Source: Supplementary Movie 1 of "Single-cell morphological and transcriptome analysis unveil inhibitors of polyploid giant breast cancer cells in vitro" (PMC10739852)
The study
The authors build an image-analysis method that sorts cultured breast cancer cells into dead cells, ordinary cells and polyploid giant cancer cells (very large nucleus or several nuclei), and use it to test how drugs change these populations.

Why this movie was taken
It is a time-lapse for following individual cells during treatment with docetaxel, a chemotherapy drug. The cells are SUM159, a human triple-negative breast cancer line, in 2D culture. Grey is brightfield. Red is most likely the nuclear marker described in the methods for time-lapse work (DsRed2 with a nuclear localisation signal, stably transfected); no live/dead dye was used in time-lapse experiments. Single panel. Other time-lapses in the paper used one image every 30 min for 2 days, with docetaxel at 1 µM, but interval, duration, dose and scale are not stated for this movie. The "Bandicam" text is a screen-recorder watermark; many frames are repeats.

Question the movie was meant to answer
What happens to individual cells and their nuclei over time under docetaxel?

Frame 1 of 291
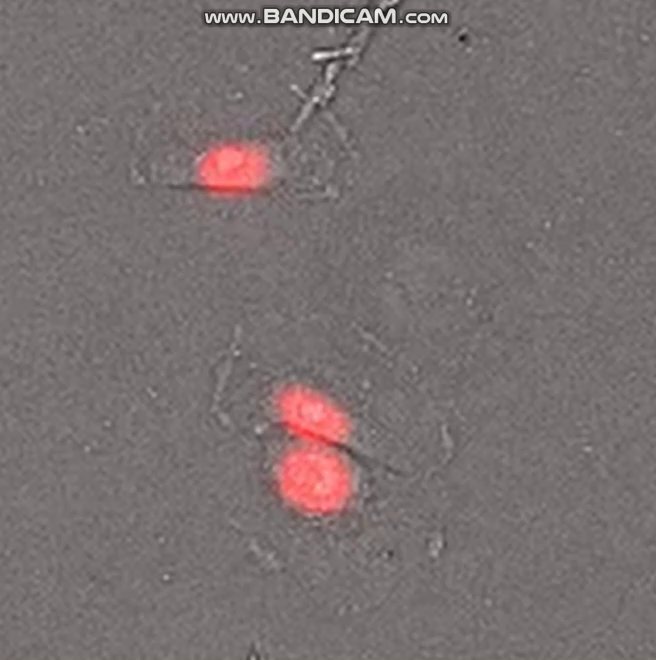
These are SUM159 triple-negative breast cancer cells, spread thinly on a culture surface, and all three labelled nuclei look to be in interphase. The red signal is most likely DsRed2 carrying a nuclear localisation signal: importins carry it into the nucleus and an intact envelope keeps it there, so its confinement to smooth-edged ovals says that the envelopes are closed. When a cell enters mitosis and its envelope breaks down, the marker should spread through the cytoplasm, then collect again in whatever nuclei re-form.

Docetaxel acts on that cycle by binding β-tubulin and stabilising microtubules. In other work, the spindle then fails to attach chromosomes properly, and the checkpoint holds the cell in mitosis. The cell may die there, divide abnormally, or slip back into interphase undivided, with one oversized nucleus or several. The movie probes which fate each cell takes.

For now, the upper cell has one nucleus and a thin cytoplasm ending in a taut edge beside it. The lower two nuclei lie almost touching, but a dark line running between them and beyond is probably a cell border, suggesting two neighbours, perhaps recent sisters; a single binucleate cell remains possible. No cell is rounded, blebbing or fragmenting, so no drug effect is evident yet.

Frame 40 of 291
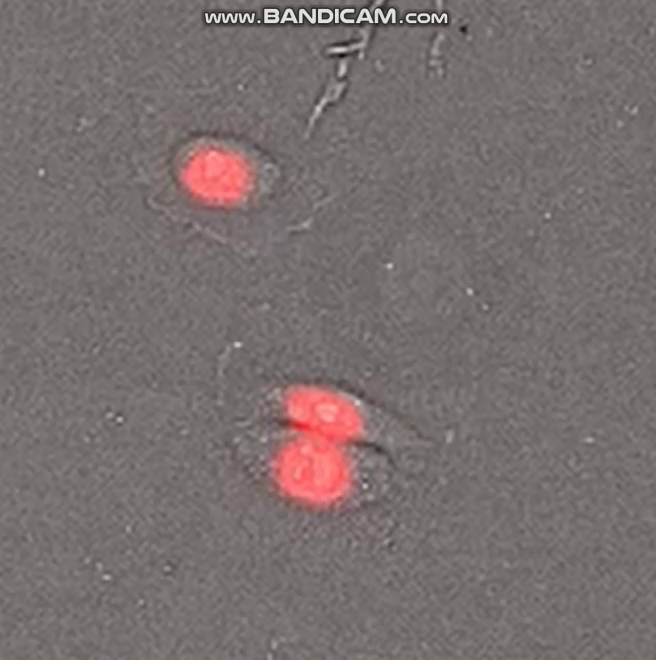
All three nuclei remain in interphase while the cells remodel their cytoplasm and edges. The marker is still held in smooth ovals, so no envelope has broken down, and none of the three has visibly entered mitosis since the first frame.

The upper cell has apparently reversed its polarity. The taut edge that ran along the lower side of its nucleus is gone. A curved margin now hugs the opposite side, and a thin, faint-edged lamella spreads toward the lower pair. Actin assembly probably pushes out this new front while myosin contracts the other side. Microtubules help to stabilise polarity, so docetaxel could contribute, but untreated cells also turn this way.

The lower pair looks more compact, with thicker, grainier cytoplasm beside the nuclei and fainter outlying edges, suggesting partial retraction. The dark line still separates the nuclei, and the upper partner now has its own tapered margin, which strengthens the reading of two adjoining cells over one binucleate cell.

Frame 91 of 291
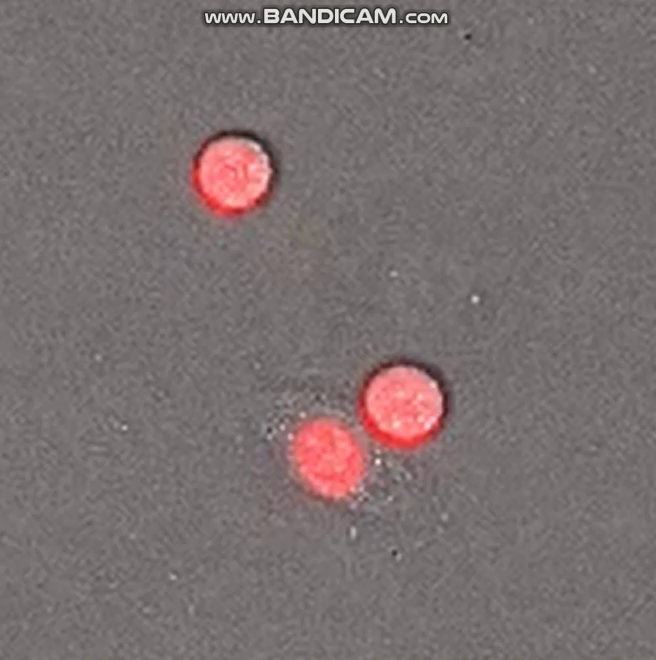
Two of the three cells have entered mitosis, so docetaxel, if already acting, has not stopped them from reaching it. The upper cell rounded first, with short spikes at its edge that were probably retraction fibres, and the upper partner of the pair followed. In both, the marker now fills the whole smooth sphere, as expected once the nuclear envelope breaks down and the DsRed2 mixes with the cytoplasm. Cyclin B-Cdk1 probably drives both changes, dismantling the lamina and pores while adhesions loosen and cortical actomyosin and internal pressure round the cell. Dying cells also round up, but neither shows blebs or fragments.

The lower partner stays spread, its marker confined to an oval nucleus. Nuclei sharing one cytoplasm usually enter mitosis together, so this confirms two separate cells.

The upper cell is still round and undivided as its neighbour rounds. This may be the start of a spindle-checkpoint arrest, but without a known interval it could still be a mitosis of normal length.

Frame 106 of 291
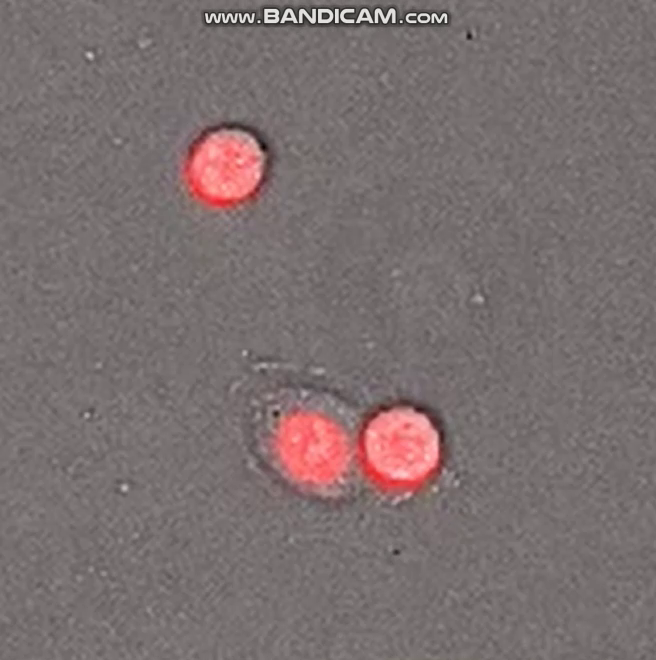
Both rounded cells remain in mitosis: each is a single smooth sphere filled with marker, with no furrow and no re-formed nucleus. This fits the spindle checkpoint holding them. In docetaxel-treated cells generally, poorly attached kinetochores keep APC/C-Cdc20 inhibited, so cyclin B and securin persist and anaphase waits. The upper cell, which rounded first, is the stronger candidate for arrest, but the unknown interval still leaves normal timing possible, and the marker does not show whether chromosomes have aligned. Neither cell blebs or shrinks, so there is no sign of death.

The lower partner is still in interphase, with its marker held in an oval nucleus. Its cytoplasm now extends away from its rounded neighbour behind a clear, curved margin, so interphase motility continues. The rounded neighbour has shifted around it by about half a cell diameter. Mitotic cells barely crawl, so the spread cell probably pulled or pushed it on loosened adhesions; the upper sphere hardly moved, which argues against general drift.

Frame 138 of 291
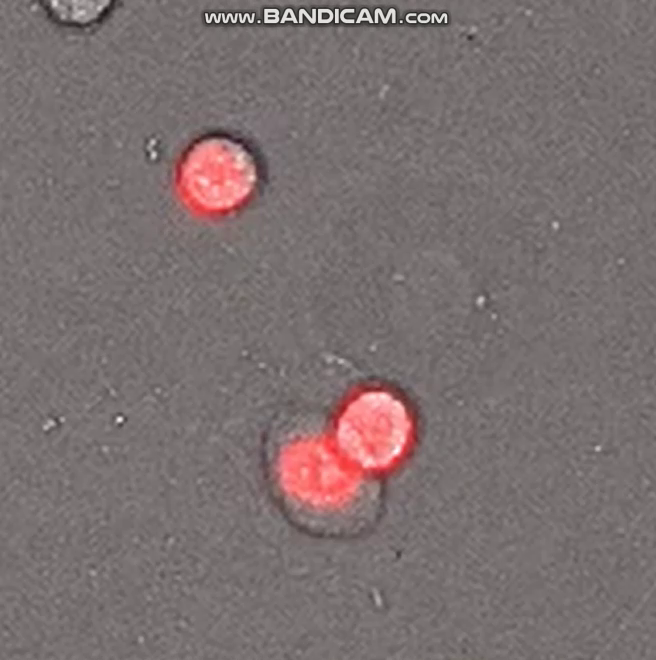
Both rounded cells still appear held in mitosis, and the case for checkpoint arrest is stronger. Neither has furrowed or re-formed a nucleus, and the marker still fills each sphere. At the 30 min spacing used in the paper's other time-lapses, the distinct images would keep the upper cell round for at least 2 h and its later-rounding neighbour for at least 1.5 h, whereas unperturbed human cells often finish mitosis in about an hour. Stabilised microtubules probably leave some kinetochores poorly attached or under low tension, keeping the checkpoint on. Both spheres stay smooth, with no blebbing or fragmentation to indicate death.

The lower partner remains in interphase and has turned again: it first became compact, then spread a broad, rounded lamella on its lower side. Its rounded neighbour first slid slightly downward along its flank, then swung back by roughly a sixth of a turn to the side away from the new lamella, and now overlaps the nuclear region. It was probably carried by its crawling partner on weak adhesions.

A round, grainy cell without visible marker has entered at the edge of the field, probably a detached or dead cell drifting in, though a non-expressing cell is possible.

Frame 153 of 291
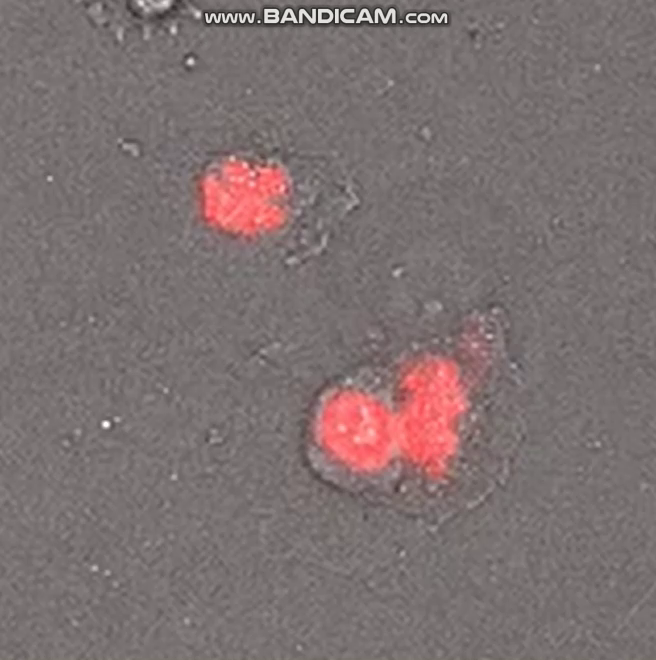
Both arrested cells have left mitosis without visibly dividing, most likely by mitotic slippage. Each has flattened again, and the marker has withdrawn from the cytoplasm into a notched, lobed mass, so envelopes have re-formed and nuclear import has resumed. In docetaxel-treated cells generally, cyclin B slowly degrades despite an active checkpoint until Cdk1 activity falls too low to hold mitosis; envelopes then close around scattered chromosomes. That would explain these lobes, which could be one misshapen nucleus or several touching micronuclei. A faint marker patch farther out in the second cell's cytoplasm may be a poorly importing micronucleus. Anaphase followed by failed cytokinesis remains possible, because the exit falls between two distinct images. Renewed spreading argues against apoptotic fragmentation.

The lower partner, identified by position, keeps a smooth oval nucleus, consistent with its never having passed through this aberrant mitosis. The other two now resemble early polyploid giant cells, although the marker cannot measure DNA content.

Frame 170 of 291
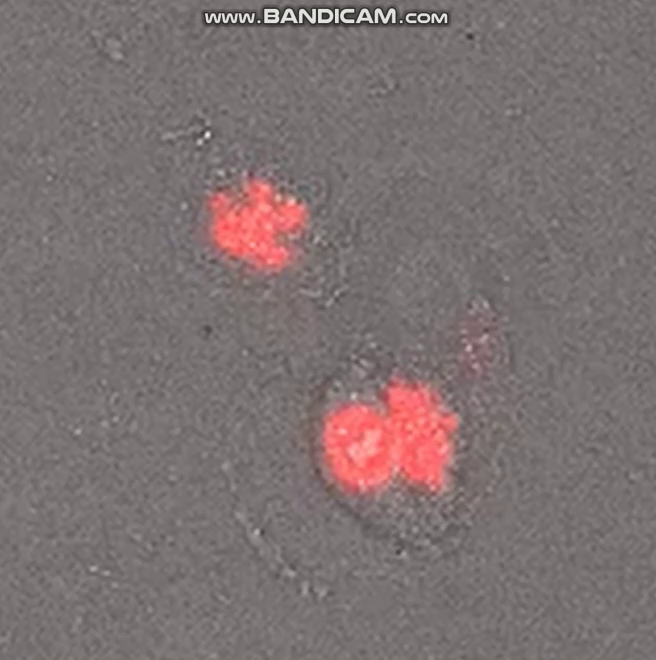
Both cells that left mitosis undivided remain in interphase, each with a stable but badly misshapen nucleus. The marker is still concentrated in the lobed masses, so import continues. The upper cell's nucleus now projects several blunt lobes around deep clefts. These have probably become clearer as the cell flattened, with envelope following scattered chromosome groups and perhaps docetaxel-stabilised microtubule bundles holding them apart. Because the lobes have persisted, they look like more than a passing stage of envelope re-formation, though connected lobes still cannot be told from touching micronuclei.

The second cell's nucleus is shorter and has moved away from the faint marker patch, which stays behind, grainy and without a clear rim. That weakens my micronucleus reading; residual marker in thick peripheral cytoplasm now seems likelier.

The lower partner keeps its smooth oval nucleus. A faint curved margin now lies well beyond the pair, suggesting a broad new lamella, probably this cell's, although softer brightfield contrast obscures the borders. No cell shows signs of death.

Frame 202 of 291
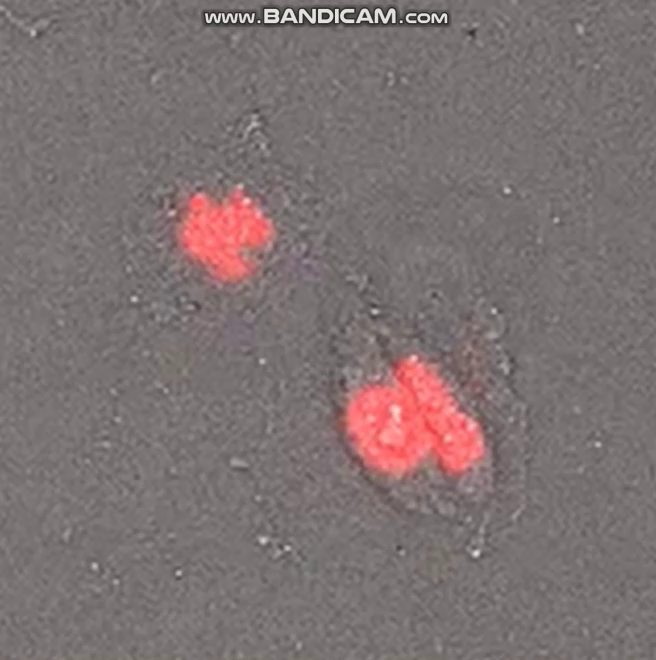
All three cells remain in interphase, and the two that exited mitosis undivided are crawling and reshaping their abnormal nuclei rather than dying or dividing again. The upper cell's nucleus keeps its marker and a deep cleft, with fewer, broader lobes, but its outline has not enlarged, so the lobes are probably being rearranged or tilted rather than inflated. It crawls sideways, and because the pair moves too, it stays about as far from the oval nucleus as before.

The second cell's nucleus has changed most, progressively lengthening into a waisted strip along its neighbour's oval nucleus. Crowding by that cell and tension from its own spreading cytoplasm are probably stretching it; a weak lamina after slippage could help. Two touching nuclei also remain possible. Its faint outlying marker patch has thinned into a diffuse streak, further favouring residual marker over a micronucleus.

The oval nucleus, by contrast, stays smooth while its outline grows by roughly a third. That could reflect growth through S or G2, or flattening as the cell respreads. The broad margin attributed to this lower partner has disappeared, while the pair has shifted the opposite way, where a tapered edge now extends. That suggests retraction and renewed polarity, so docetaxel has not abolished motility.

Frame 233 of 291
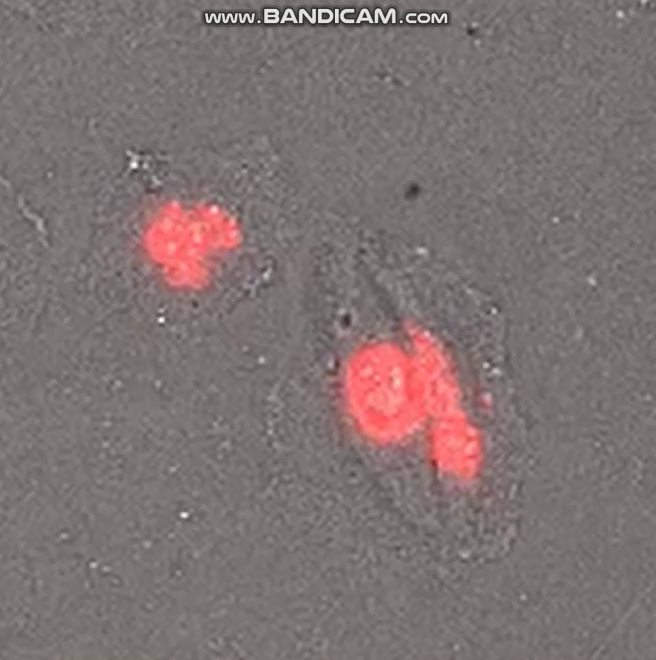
The two slipped cells are still in interphase, and their abnormal nuclei stay lobed rather than rounding up. The second cell's nucleus has lengthened, mostly late in this interval, into a thin tapering arm and a rounded lobe joined at a narrow waist. Grainy cytoplasm now spreads farther beyond both ends of the pair, so pull from opposing edges and pressure from the neighbour are probably drawing it out. It may be separating into two bodies, but no gap is visible, and two nuclei sliding apart would look similar.

The upper cell keeps crawling, but the pair moves as well, so its distance from the oval nucleus hardly changes. Its nucleus now shows three blunt lobes, with clefts about as deep as before and little change in area. Shifting tilt or crawling forces could rearrange the lobes in this way without the nucleus growing.

A compact marker speck now lies beside the stretched nucleus, close to where the diffuse streak had been. The speck could be that residue gathered into lysosomes, where red fluorescent proteins resist proteases and accumulate in other work [PMC9385206], or a tiny micronucleus.

The third cell keeps a smooth oval nucleus, with paler areas that may be nucleoli.

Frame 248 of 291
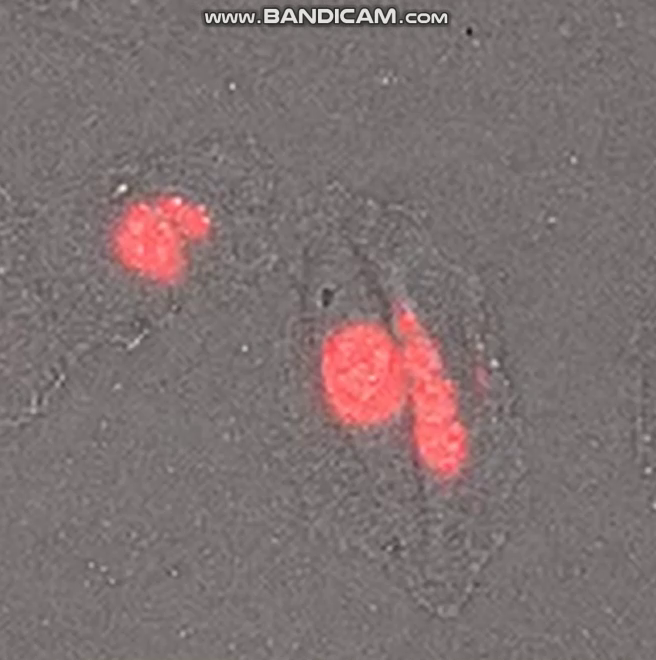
The two slipped cells remain in interphase and keep spreading, while their nuclei are remoulded without splitting. The second cell's nucleus has straightened into a beaded strip with several shallow constrictions in place of one dominant waist, and its lobes are still continuous. That weakens my suggestion that it was separating into two bodies. A multilobed nucleus drawn out along the cell axis fits better, although a row of touching micronuclei would look alike. Pull from the pair's edges probably keeps it stretched: a tapered tip now reaches well beyond its lower end, even as both nuclei shift the opposite way.

The upper cell's nucleus has crawled on and folded into a thick body with a hooked arm around a deep cleft. The pair's nuclei shift partly in the same direction, so the separation barely changes. A long concave margin below the upper nucleus probably marks a large lamella on the side it is moving toward, though a neighbour could contribute.

The marker speck persists, fainter, so it remains unresolved. The third nucleus stays a smooth oval, and no cell shows blebbing or fragmentation.

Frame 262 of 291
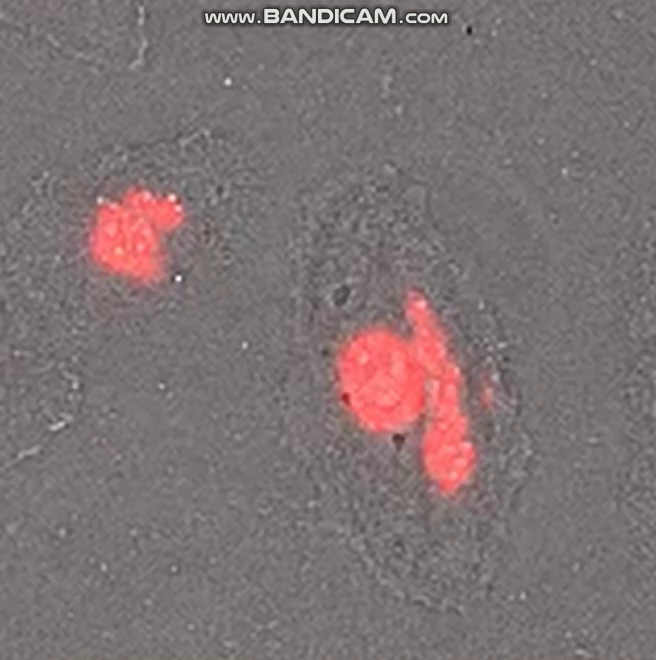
The two slipped cells remain in interphase with continuous, import-competent nuclei, still being reshaped rather than divided. The second cell's beaded strip has lengthened by about a sixth into a thin arm leading through a narrow middle into a swollen lower lobe. Chromatin and nucleoplasm have probably been redistributed as pull and crowding change along its length. Shapes that keep reverting, without a gap, again favour a deformable multilobed nucleus, though touching micronuclei remain possible.

The pair's nuclei shift together away from the upper cell. The marker speck moves mainly along the strip toward its lower lobe rather than simply following the nuclei, so it is probably loose in the second cell's cytoplasm, identity unresolved. The pair's tapered tip has become blunter, suggesting retraction, while grainy cytoplasm now extends beyond the other end.

The upper cell's nucleus also moves on, so the gap to the pair now clearly widens; its cleft stays open. The concave margin has withdrawn from beside the nucleus but advanced farther out, as a turning lamella would, if it belongs to this cell. The third nucleus stays smooth and oval, and no cell shows death or renewed mitosis.

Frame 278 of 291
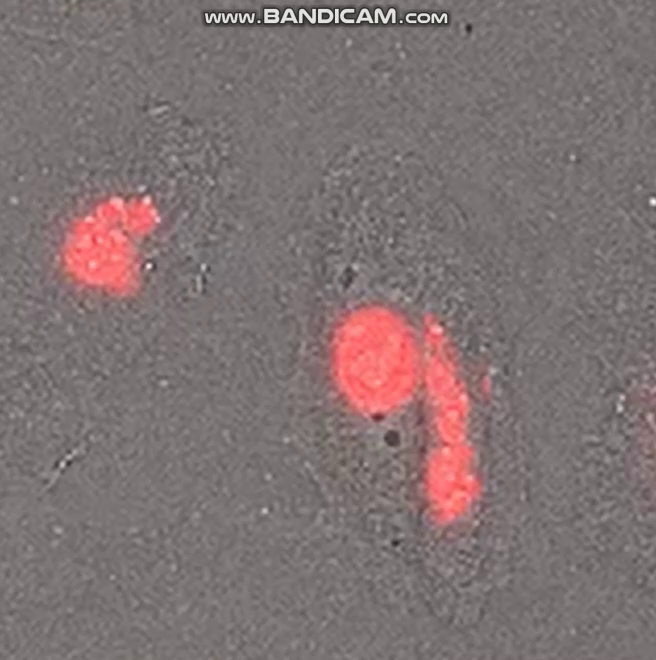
The second slipped cell and its neighbour are sliding past each other, and the second cell's multilobed nucleus stays stretched. The oval nucleus has moved toward the upper end of the pair while the strip moved the other way, opening a narrow unlabelled gap between them. Opposed movement fits two separately motile cells. Because the strip keeps its length after losing contact with the oval nucleus, crowding by it now seems a lesser cause. Tension from the cell's own cytoskeleton, or a weak lamina that recovers slowly, seems likelier. In other work, paclitaxel, a related taxane, bundles microtubules and vimentin against the interphase envelope and deforms nuclei through SUN2, including in breast cancer cells [PMC12863304]; docetaxel could act similarly here. Grainy cytoplasm reaches beyond the strip's leading lower lobe, now set off by a sharper constriction but still joined.

The marker speck moved opposite to the strip as it slid, so it is not fixed to that nucleus.

The upper cell's nucleus keeps crawling outward with a rounded lobe budding beside its cleft, while cytoplasm appears to trail behind. The strip is left farther away, but the oval nucleus stays at the same distance. Faint marker at the field's edge suggests another cell arriving. No visible cell divides or dies.

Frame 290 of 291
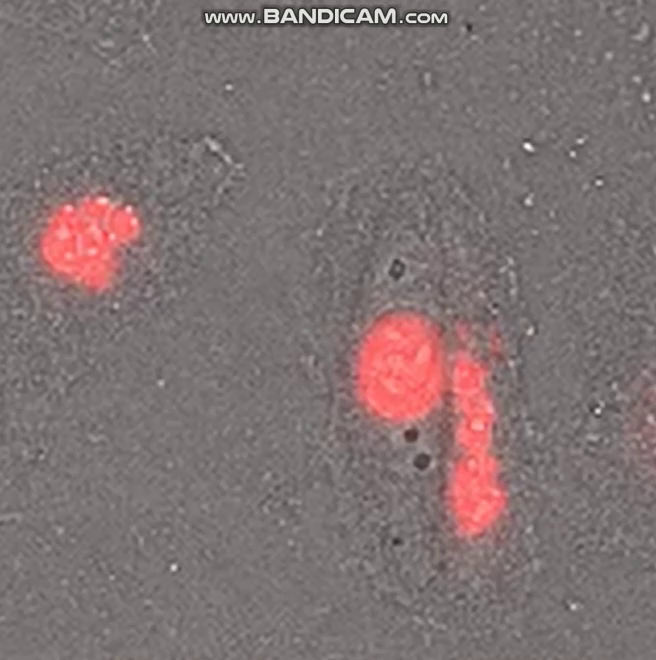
The second slipped cell's nucleus is shortening, as its thin upper arm has drawn in to a blunt end while the lower lobe stays joined. Pull on that end has probably eased, letting lamina and chromatin recoil, which fits tension as the main cause of the stretching. A faint marker spot remains where the tip had been, with a haze in the cytoplasm beyond. The tip may have pinched off, or ruptured and leaked DsRed2, but out-of-focus nucleus or residual marker could look the same.

The oval nucleus and the strip now move together, away from the upper cell, so their opposed sliding was brief. The upper cell's nucleus travels the other way, its budding lobe drawn closer but its cleft retained.

Both cells that left mitosis undivided are still alive, motile and importing marker into abnormal nuclei, as expected of early polyploid giant cells. The upper one's nuclear outline is now almost twice its size just before rounding. The third cell never visibly entered mitosis, yet its smooth nucleus has also grown, to about 1.8 times its outline at the start. Enlargement therefore does not separate the two histories, but shape does, which suggests that the deformity follows aberrant mitosis rather than drug exposure alone. Three cells without an untreated control cannot establish that.

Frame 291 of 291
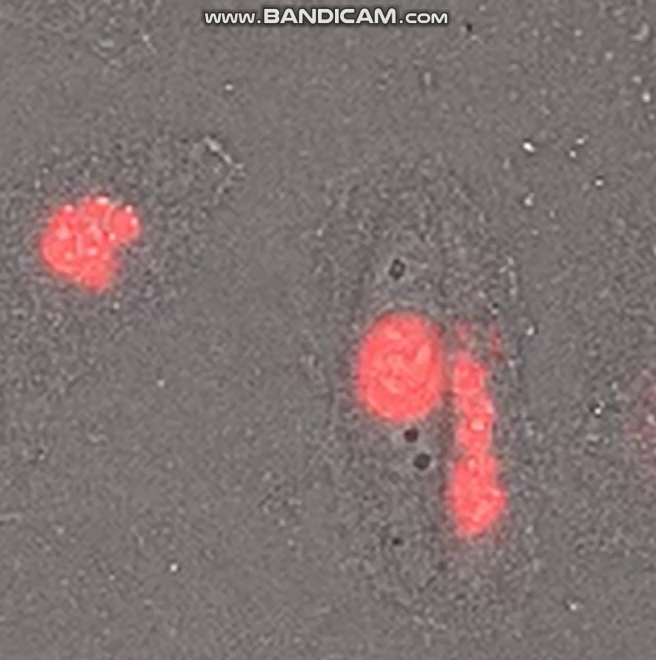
The three cells show no change: this last frame appears to repeat the same image, so it adds no biological time and cannot show whether the stretched nucleus is still recoiling or whether the faint marker spot at its former tip is a detached fragment. The two slipped cells are therefore last seen alive in interphase, with marker held in lobed nuclei, beside a neighbour whose nucleus is still a smooth oval. Whether the slipped cells later re-replicate their DNA, arrest through p53-independent or other routes, or die lies beyond this movie, as does whether the neighbour's large smooth nucleus would go on to enter mitosis.

